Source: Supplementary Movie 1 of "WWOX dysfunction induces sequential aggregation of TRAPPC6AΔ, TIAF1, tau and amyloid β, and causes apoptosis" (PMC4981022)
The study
The authors examine how the tumour suppressor WWOX and TPC6AΔ, a shortened isoform of the vesicle-trafficking protein TRAPPC6A, interact and where they are located in cultured cells, and how the growth factor TGF-β1 affects this. They use time-lapse fluorescence and FRET microscopy.

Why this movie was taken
The text cites Movies 1 to 3 together for one experiment. COS7 cells (monkey kidney fibroblasts) transiently overexpress EYFP-tagged WWOX and ECFP-tagged TPC6AΔ. After 24 h in culture they are treated with TGF-β1 (5 ng/ml) and filmed. FRET (excitation 440 nm, emission 535 nm) reports close association of the two tagged proteins. The file is a single panel in yellow-green on black; the paper does not say which of the three movies shows which channel, so this could be EYFP-WWOX, the FRET signal or another display. No clock or scale bar is visible in the frames supplied; frame interval and scale are not stated.

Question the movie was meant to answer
Do the location and association of WWOX and TPC6AΔ change over time under TGF-β1, and does the cell itself change?

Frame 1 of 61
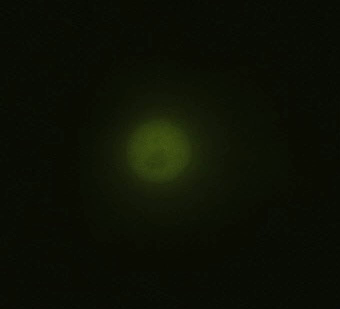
The system is a single COS7 fibroblast overexpressing two tagged proteins, EYFP-WWOX and ECFP-TPC6AΔ. WWOX carries two WW domains, which bind proline-rich partners, and a dehydrogenase-like domain; in other work it is found at mitochondria and in the cytoplasm, and enters the nucleus after stress or tyrosine phosphorylation. Full-length TRAPPC6A belongs to the TRAPP complex, which tethers vesicles travelling between ER and Golgi. TGF-β1 acts at surface receptors and signals to the nucleus, classically through Smads, so it could change where these proteins reside or whether they stay together.

At the start, the labelled protein is concentrated in a smooth, round compartment that is most likely the nucleus. A darker patch inside it is probably a nucleolus from which the protein is partly excluded. A much dimmer surround suggests a smaller pool in a spread cytoplasm, although out-of-focus nuclear light contributes to it. The protein appears diffuse, with no resolvable puncta or aggregates. A rounded whole cell is a less likely alternative.

Because the channel is unknown, this could show WWOX alone or its close association with TPC6AΔ. The nuclear enrichment cannot yet be credited to TGF-β1, since overexpression alone might produce it and no untreated frame is available.

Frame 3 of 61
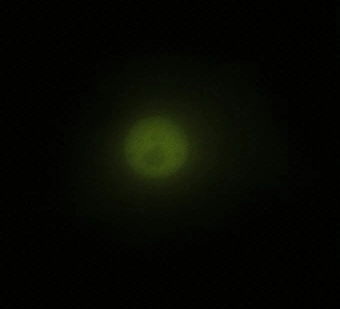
The labelled protein stays concentrated in the nucleus, with no sign yet that it is leaving, clustering or moving to another compartment. The round outline keeps its size, and the label remains smooth right up to the nuclear edge. The paler patch keeps its place within the nucleus across these frames and is now a little better defined. That persistence supports a nucleolus, a dense body of rRNA and ribosomal proteins that probably leaves little room for the tagged protein, over a passing gap in the label.

The whole nucleus has shifted by only a small fraction of its diameter, with the patch carried along. The cell may be moving its nucleus slightly, but stage drift would look the same. The nuclear signal is marginally brighter, but the background level also changed after the first frame, so this is not evidence of more WWOX or closer association with TPC6AΔ. Any response to TGF-β1 is not yet visible in this channel.

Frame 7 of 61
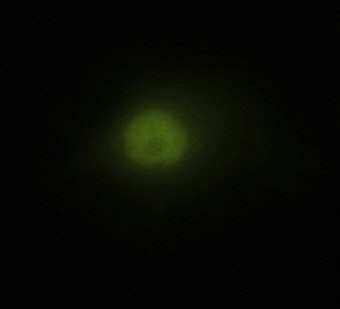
The nucleus is beginning to change shape while the labelled protein stays most concentrated inside it. From about frame 5 its side nearest the presumed nucleolus flattens, and by now that side is slightly dented. The nucleus has become a little shorter along that axis while its width barely changes, which stage drift alone would not produce. It also moves gradually away from the flattened side.

Cytoskeletal forces probably press on or pull the nuclear envelope; in other cells, actin and microtubules act on it through LINC complexes. A tilt or focus change could contribute, as the rim is softer. The cell is reshaping at the same time: its dim lower and side margins draw in and leave tapering corners that still reach outward. Retraction between points that remain stuck to the dish fits this best, so loss of spreading is already under way.

The label stays diffuse, without puncta or obvious export. TGF-β1 can raise actin contractility in other cells, but nothing here ties this deformation to TGF-β1 or to the overexpressed proteins.

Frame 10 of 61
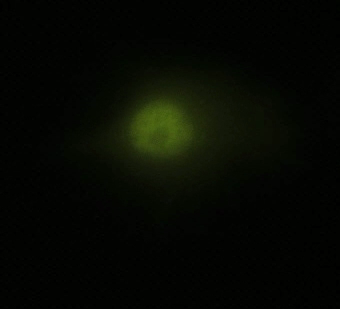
The nucleus keeps moving in the same direction, away from the side that had flattened, and has now travelled roughly a sixth of its diameter in three frames. It approaches a cell margin that hardly moves, so this is displacement within the cell and not just stage drift. Its deformation is uneven: the flattened side is clearest at frame 8, then partly rounds out by frames 9 and 10, while a shoulder forms on one flank. The dent noted earlier therefore looks transient, but the nucleus does not regain its original profile, which is now nearly a fifth smaller than at the start. Fluctuating cytoskeletal load on a nucleus that is also losing its flattening would fit, although a tilt or focus change could exaggerate it.

The presumed nucleolus travels with the nucleus and keeps its place inside, so there is little sign of rotation. The dim cytoplasm now tapers into a narrow extension on one side, and its margin on the other side draws in. The cell is reshaping as it carries its nucleus along.

The labelled protein remains most concentrated in the nucleus and diffuse, so cell mechanics change before any visible clustering of the protein.

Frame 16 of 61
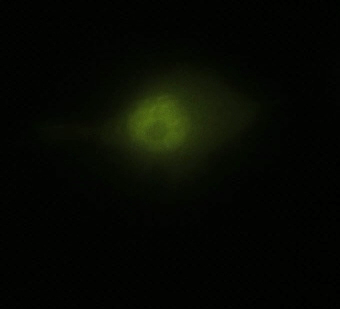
The cell is drawing in its broad side and becoming spindle-shaped, with a narrow process on the opposite side. From about frame 13, and fastest around frame 15, the broad margin retreats toward the nucleus and narrows to a point, while the process becomes better defined and reaches farther out. The nucleus shifts only slightly, so stage drift cannot explain this reshaping. Loss of adhesion and actomyosin contraction probably pull the margin in; whether the process is growing or simply filling with enough labelled cytoplasm to become visible is unclear.

The nucleus stops its earlier course by about frame 12, then edges toward the process, away from the retreating margin. Cytoplasmic signal near the nucleus rises modestly, which a thicker, gathered cytoplasm would explain without nuclear export. Inside the nucleus, the presumed nucleolus sharpens and the label looks more mottled, perhaps following chromatin, though better focus would do the same. The cell is changing shape, but the protein stays most concentrated in the nucleus, and nothing here separates a TGF-β1 effect from ordinary motility or stress.

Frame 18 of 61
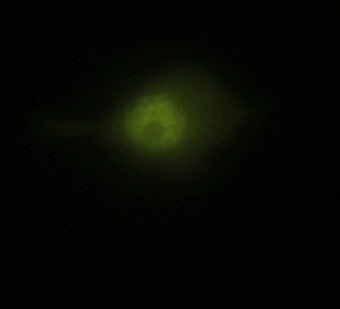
The cell is still pulling in its broad side, and the retreat now leaves a faint, thin tail beyond the main margin. Between frames 17 and 18 the bulk of the cytoplasm draws closer to the nucleus while this strand stays behind, as expected if a small part of the edge is still stuck to the dish. In other fibroblasts, actomyosin pulls the cell body in faster than adhesions at a trailing edge let go.

The opposite process brightens and its visible tip reaches slightly farther. The nucleus edges toward it, so the cell looks increasingly polarised along that axis, although only sustained travel would show migration rather than contraction. The nuclear side facing the retreating cytoplasm straightens, probably under load from the gathering cell body.

Perinuclear cytoplasm also brightens slightly, consistent with thickening. The nucleus stays clearly brightest and the presumed nucleolus remains distinct, so there is still no clear sign of export or clustering.

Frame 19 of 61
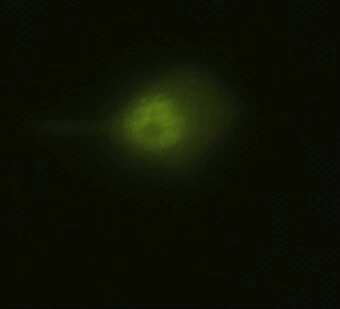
The cell continues to gather its cytoplasm around the nucleus. The retreating margin is slightly nearer and blunter than in frame 18, while the opposite process keeps its position and length, which suggests that it still anchors the cell while the other side contracts.

The faint tail beyond the retreating margin cannot be made out, but this is not evidence that its attachment has let go. A haze over the whole field hides anything so dim in this frame, and a companion recording of the same cell still shows the strand. The broad side is therefore probably still tethered at that corner, so contraction is pulling against an adhesion at each end.

The nucleus hardly moves. Its rim and the presumed nucleolus look softer, but the nucleolus remains clearly poorer in label than its surroundings, so protein has not entered it. Because the haze covers the cell-free background as well, the softening says little about the height of the nucleus. The cytoplasm next to the nucleus is not clearly brighter than in frame 18, so there is no new sign of WWOX or TPC6AΔ export. The nucleus stays brightest, without puncta.

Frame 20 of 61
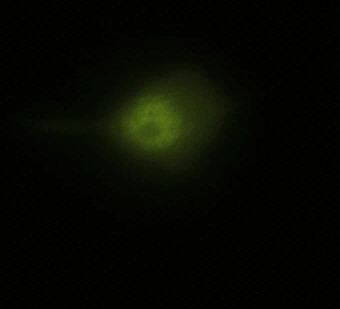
The cell keeps drawing its broad side in toward the nucleus, and its margin there now comes to a blunt corner. The faint tail is visible again at that corner, so this edge is still held by a thin strand while the cortex around it retracts. The edge moves farther than the nucleus, so retraction continues beyond any shared drift. The nucleus shifts slightly toward the opposite process, whose visible tip also lies a little farther out. The process therefore still looks anchored, but this small step could be drift and does not establish migration.

The presumed nucleolus has a clear outline again now that the field is no longer hazy, and a second, much smaller dark spot appears in the nucleoplasm, perhaps a small nucleolus or another label-poor region. The quick return supports the view that protein had not entered the nucleolus, and gives no reason to think that the nucleus had lifted and dropped back. The nucleus also looks rounder, so its straightened side was temporary or hard to judge. The label stays most concentrated in the nucleus, with no clear export or clustering.

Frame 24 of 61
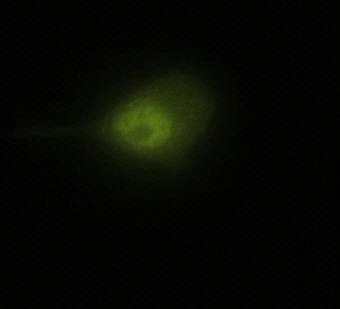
The cell is compacting into a teardrop and now carries its nucleus toward the narrow process. From frame 20 to 24 the broad margin draws in about one and a half times as far as the nucleus advances in the same direction, so the rear is still contracting. The nucleus, process base and visible tip all shift that way, so some drift is possible. Still, the nucleus has advanced over several frames, which makes polarised movement more plausible than at frame 20. Actomyosin behind the nucleus probably pushes it while the process still holds the front.

The nucleus also becomes oval, shortening across the cell's axis by about a fifth, as expected if the narrowing cell body squeezes it, although sharper focus trims its blurred rim. The nucleolus is clearer, and uneven label around it probably reflects chromatin.

A faint bright granule sits at the nuclear margin in several frames, perhaps a small vesicle cluster, but it is too weak to call relocation. The protein stays most concentrated in the nucleus.

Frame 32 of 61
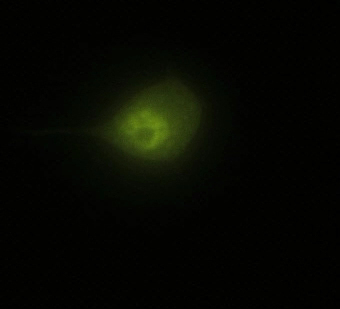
The cell is now rounding up, and its nucleus is contracting with it. The broad margin retreats fastest up to about frame 28, then slows as its lower corner smooths into a curved, better-defined edge. The process thins to a fine strand, as expected if a contractile cortex pulls cytoplasm into the body while a distant adhesion still holds. A faint spike on the upper shoulder from about frame 28 is probably a retraction fibre, so the cell has a second, weaker attachment.

Mainly between frames 29 and 31, the nucleus shortens from its process-facing side, and the nucleolus becomes rounder without clearly shrinking. The nucleus no longer advances, so the polarised movement I favoured at frame 24 was not sustained; contraction fits better. Loss of spreading probably lets the nucleus become taller and narrower; in other cells detached from the dish, flattened nuclei round up within minutes without measurable volume change (PMC4177564). Tilt or water loss could also shrink its profile. Early apoptosis is possible, since WWOX promotes it in other work, but there is no blebbing or nuclear fragmentation.

Nuclear and cytoplasmic label both brighten while the total signal hardly changes, so a thicker cell is gathering its existing protein; some leakage from the nucleus cannot be excluded. No puncta form.

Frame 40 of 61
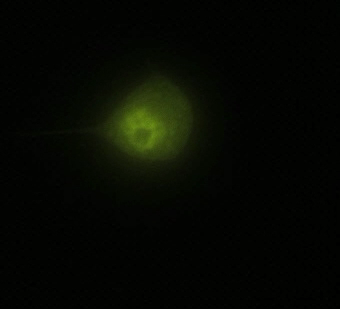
The cell continues to round up, though now slowly: its broad side draws in by only a small fraction of the body length, mostly before about frame 37, and then nearly holds. The upper shoulder moves toward the process and the body becomes shorter and fuller, which suggests that a contractile cortex is approaching balance with internal pressure and the remaining adhesions. The process stays thin, straight and better defined from a sharp neck, as a tethered strand under tension would, although better focus could also make it clearer.

The nucleus loses some length along the cell's axis but not across it, so it becomes rounder instead of shrinking evenly. Its centre moves toward the process only about half as far as the rear margin does, which again favours contraction over migration.

The nucleolus becomes rounder and about a sixth smaller by frame 36, then holds, much as the nucleus around it does. It stays clearly poorer in label, so there is no sign of protein entering it. The label remains most concentrated in the mottled nucleus, without puncta or a clear shift to the cytoplasm. With no blebbing or nuclear fragmentation, apoptosis remains unproven.

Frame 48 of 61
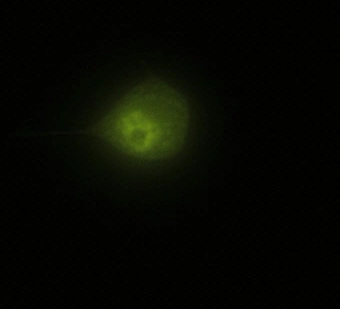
The cell has almost stopped contracting and now shifts slightly toward its main attachment. The rear margin and nucleus move that way by about the same small amount, and the neck of the process only a little more, so the body is hardly being stretched and drift could explain much of the step. The rear margin flattens and the neck tapers more gently, so the body looks more angular and "continues to round up" in my last note no longer fits. A very faint strand rises from the upper shoulder; a companion recording of the same cell shows it clearly, so it is most likely a retraction fibre marking a second attachment.

The nucleolus looks a little smaller, which could reflect nucleolar stress, nuclear reshaping or a change in focal plane.

The nuclear border is less distinct against the cytoplasm, but overlapping light from a thick cell could cause this without export. Fine bright granules begin to show in the cytoplasm near the rear margin. Their presence in the companion recording too makes label around organelles, or swelling organelles that displace it, more likely than noise. The label remains most concentrated in the nucleus, without blebbing or fragmentation.

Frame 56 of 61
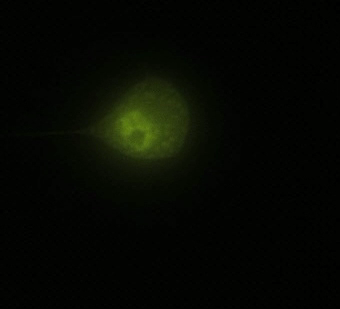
The cell has nearly reached a mechanical standstill, held by its main process. The rear margin and lower edge barely move, so cortical tension, internal pressure and the remaining adhesions probably now balance. The upper shoulder is the exception: its peak softens into a curve by about frame 52. The strand above it becomes very hard to see here, but a faint stub remains at frame 55 and a companion recording of the same cell still shows the fibre. The second attachment suggested at frame 48 has therefore probably weakened without letting go.

The nucleus edges toward the process while the rear margin stays put, a step too small to show renewed migration. Its border facing the broad cytoplasm is clearer again, which supports overlapping light as the cause of the earlier blur. The nucleolus persists and stays about the same size, weakening the case for progressive nucleolar stress.

The rear cytoplasm becomes more granular. This has built up gradually since about frame 44, and the same granules show in the companion recording, so focus alone is an unlikely cause. Label around swollen mitochondria, vacuoles or other vesicles would fit. The nucleus is still brightest, although the larger cytoplasm now contributes more of the total signal, and the cell shows no blebbing or fragmentation.

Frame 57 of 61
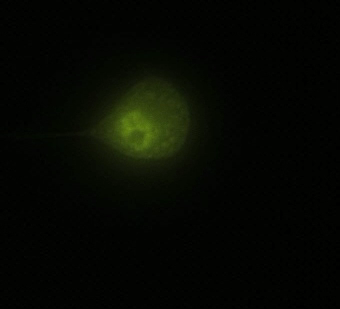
The cell stays close to mechanical balance, but its tether shifts slightly. The neck and the visible part of the process move sideways together by about half the width of the strand, while the nucleus and the rear margin hold still, so stage drift cannot easily explain it. A strand held under tension would swing like this if its distant adhesion slipped a little or if the cortex at its base pulled unevenly; which of these happened is unknown, because the far end is too dim to follow. The process stays thin and nearly straight, so the cell is probably still anchored. Side-to-side shifts of similar size occurred over the preceding frames, so a passing fluctuation is the simplest reading.

The nucleus keeps its size and its nucleolus, and its mottling and process-facing border only soften, as a slight focus change would do. The rear cytoplasm keeps its small bright granules, which lie close to the margin and look like label around organelles rather than large aggregates. The label shows no new export, whether it reports WWOX alone or its association with TPC6AΔ.

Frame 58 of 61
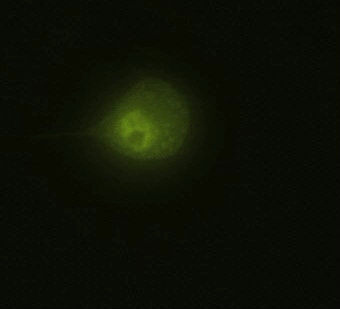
The cell holds its mechanical balance over this single frame, with no renewed contraction. The rear margin and lower edge stay in place, and the nucleus does not move enough to count as migration. The process keeps the position it took in frame 57, neither swinging back nor slipping farther. That slightly favours a lasting readjustment of the tether over a passing fluctuation, though one more frame cannot settle it.

The process and its neck look fainter, but a haze over the whole field, including cell-free background, lowers the contrast of anything this dim. It explains the change better than a strand that is thinning or letting go. The upper shoulder shows a faint corner where the retraction fibre joins the cell. It probably marks that remaining second attachment, not renewed protrusion.

The label remains most concentrated in the nucleus and low in the nucleolus, and small bright granules persist in the rear cytoplasm. No blebbing or nuclear fragmentation appears.

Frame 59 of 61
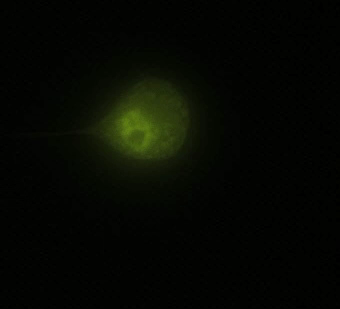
The cell is still anchored and mechanically near balance, but its tether has not fully settled. The whole visible process swings back sideways, its base and outer part by about the same amount, and returns close to where it lay at frame 56. The rear margin and nucleolus stay almost in place. This weakens the lasting readjustment I favoured at frame 58: the strand is probably fluctuating under tension. Because base and outer part move together, the swing does not show whether the cortex at the neck or the distant adhesion is responsible.

The process is distinct again now that background haze has dropped, which supports the view that its fading was not detachment. The corner on the upper shoulder is harder to see, but a companion recording still shows the fibre there, so the second attachment has probably not released.

The nucleus keeps its size, and its nucleolus still largely excludes label. The label remains most concentrated in the nucleus, and the rear cytoplasm keeps its granules, without clear export, blebbing or fragmentation.

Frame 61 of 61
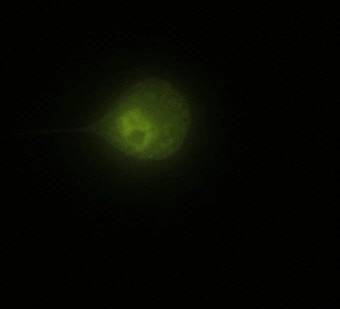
The cell ends the movie contracted but still anchored, with its tether still swinging. Over both of the last two frames the process moves sideways in the same direction as before, and its outer visible part moves at least as far as its base, while the rear margin stays in place and the nucleus moves much less. A cortical pull at the neck alone would move the base most, so the outer strand cannot be firmly fixed within view; its adhesion probably lies farther out or is slipping.

The nucleus stays brightest and its nucleolus remains label-poor. The granules near the rear margin are now plainest, and some small label-poor spots lie among them, as vacuoles or swollen mitochondria displacing cytoplasm would appear. They have built up gradually, so focus alone is an unlikely explanation.

Across the movie, the cell goes from spread to teardrop-shaped and its nucleus loses about 60% of its profile, while the label stays most concentrated in the nucleus but evens out toward the cytoplasm, without large aggregates, blebbing or fragmentation. That fits stress, contraction or early death, but without an untreated cell or known channel, neither TGF-β1 nor a change in WWOX–TPC6AΔ association can be identified as the cause.

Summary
The system is one COS7 fibroblast in which cortical tension pulls against adhesion while a tagged protein stays most concentrated in the nucleus. The movie gives no frame interval, so times are frame numbers. At frame 1 the cell is spread, with dim cytoplasm around a round, bright nucleus and a label-poor region that is probably a nucleolus. By frame 7 the margins are already drawing in between tapering corners, and the nucleus deforms and moves within the cell (frames 5–10). From about frame 13 the broad side retracts while a narrow process holds opposite it, which suggests that actomyosin contracts the cell as adhesions release. By frame 24 the cell is a teardrop. Its nuclear profile shrinks throughout, by about a fifth at frame 10 and over half at frame 32. Contraction slows after about frame 37 and nearly stops by frame 56, with the process and probably a thin fibre at the shoulder still attached. From about frame 44 the rear cytoplasm becomes granular. The tether swings slightly at frames 57–61. There is no blebbing or nuclear fragmentation.

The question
This movie answers the question partly. The cell clearly changes: it retracts (from frame 7, mostly frames 13–32), its nucleus shrinks in profile (clearest in frames 1, 24 and 56), and it ends as a tethered teardrop (frame 61). The label evens out without leaving the nucleus: nuclear brightness relative to nearby cytoplasm falls from about 2.4 to 1.5, while the nucleolus stays label-poor. Signal summed over the nuclear outline falls by about two-fifths, but whole-cell signal barely changes. Two companion movies of the same cell show the same fall. A thicker cytoplasm and out-of-focus light could explain much of this; partial export of both proteins cannot be excluded. Association of WWOX with TPC6AΔ cannot be judged, because it is unknown whether this movie or its yellow-green companion shows FRET, and display scaling is unknown. This signal does rise by roughly a tenth or more relative to the companions at frames 2–10, then tracks them. With no untreated cell, no effect can be assigned to TGF-β1; illumination stress is another possible cause.

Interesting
First, the nucleus loses about 60% of its projected area as the cell loses spread area. This could mean relaxation into a taller shape, as when detached cells round their nuclei within minutes without measurable volume change (PMC4177564), or true volume loss, as in early apoptosis. The smaller profile is fairly certain; the cause is not. Confocal volume imaging with a DNA dye and a caspase reporter, with and without a myosin inhibitor, would separate them.

Second, the presumed nucleolus becomes rounder at frames 29–31 and somewhat smaller over frames 32–36, then persists. This could reflect reduced rRNA synthesis or only nuclear reshaping. My confidence is low to moderate. Imaging a nucleolar marker such as fibrillarin alongside nascent rRNA labelling would test it.

Third, the rear cytoplasm becomes granular from about frame 44 to the end, with matching granules in the companion movies. Label may surround swollen mitochondria, vacuoles or vesicles. That the granules are real is fairly certain; their identity is not. Co-imaging mitochondrial, lysosomal and Golgi markers, with tag-only and untreated controls, would test it.

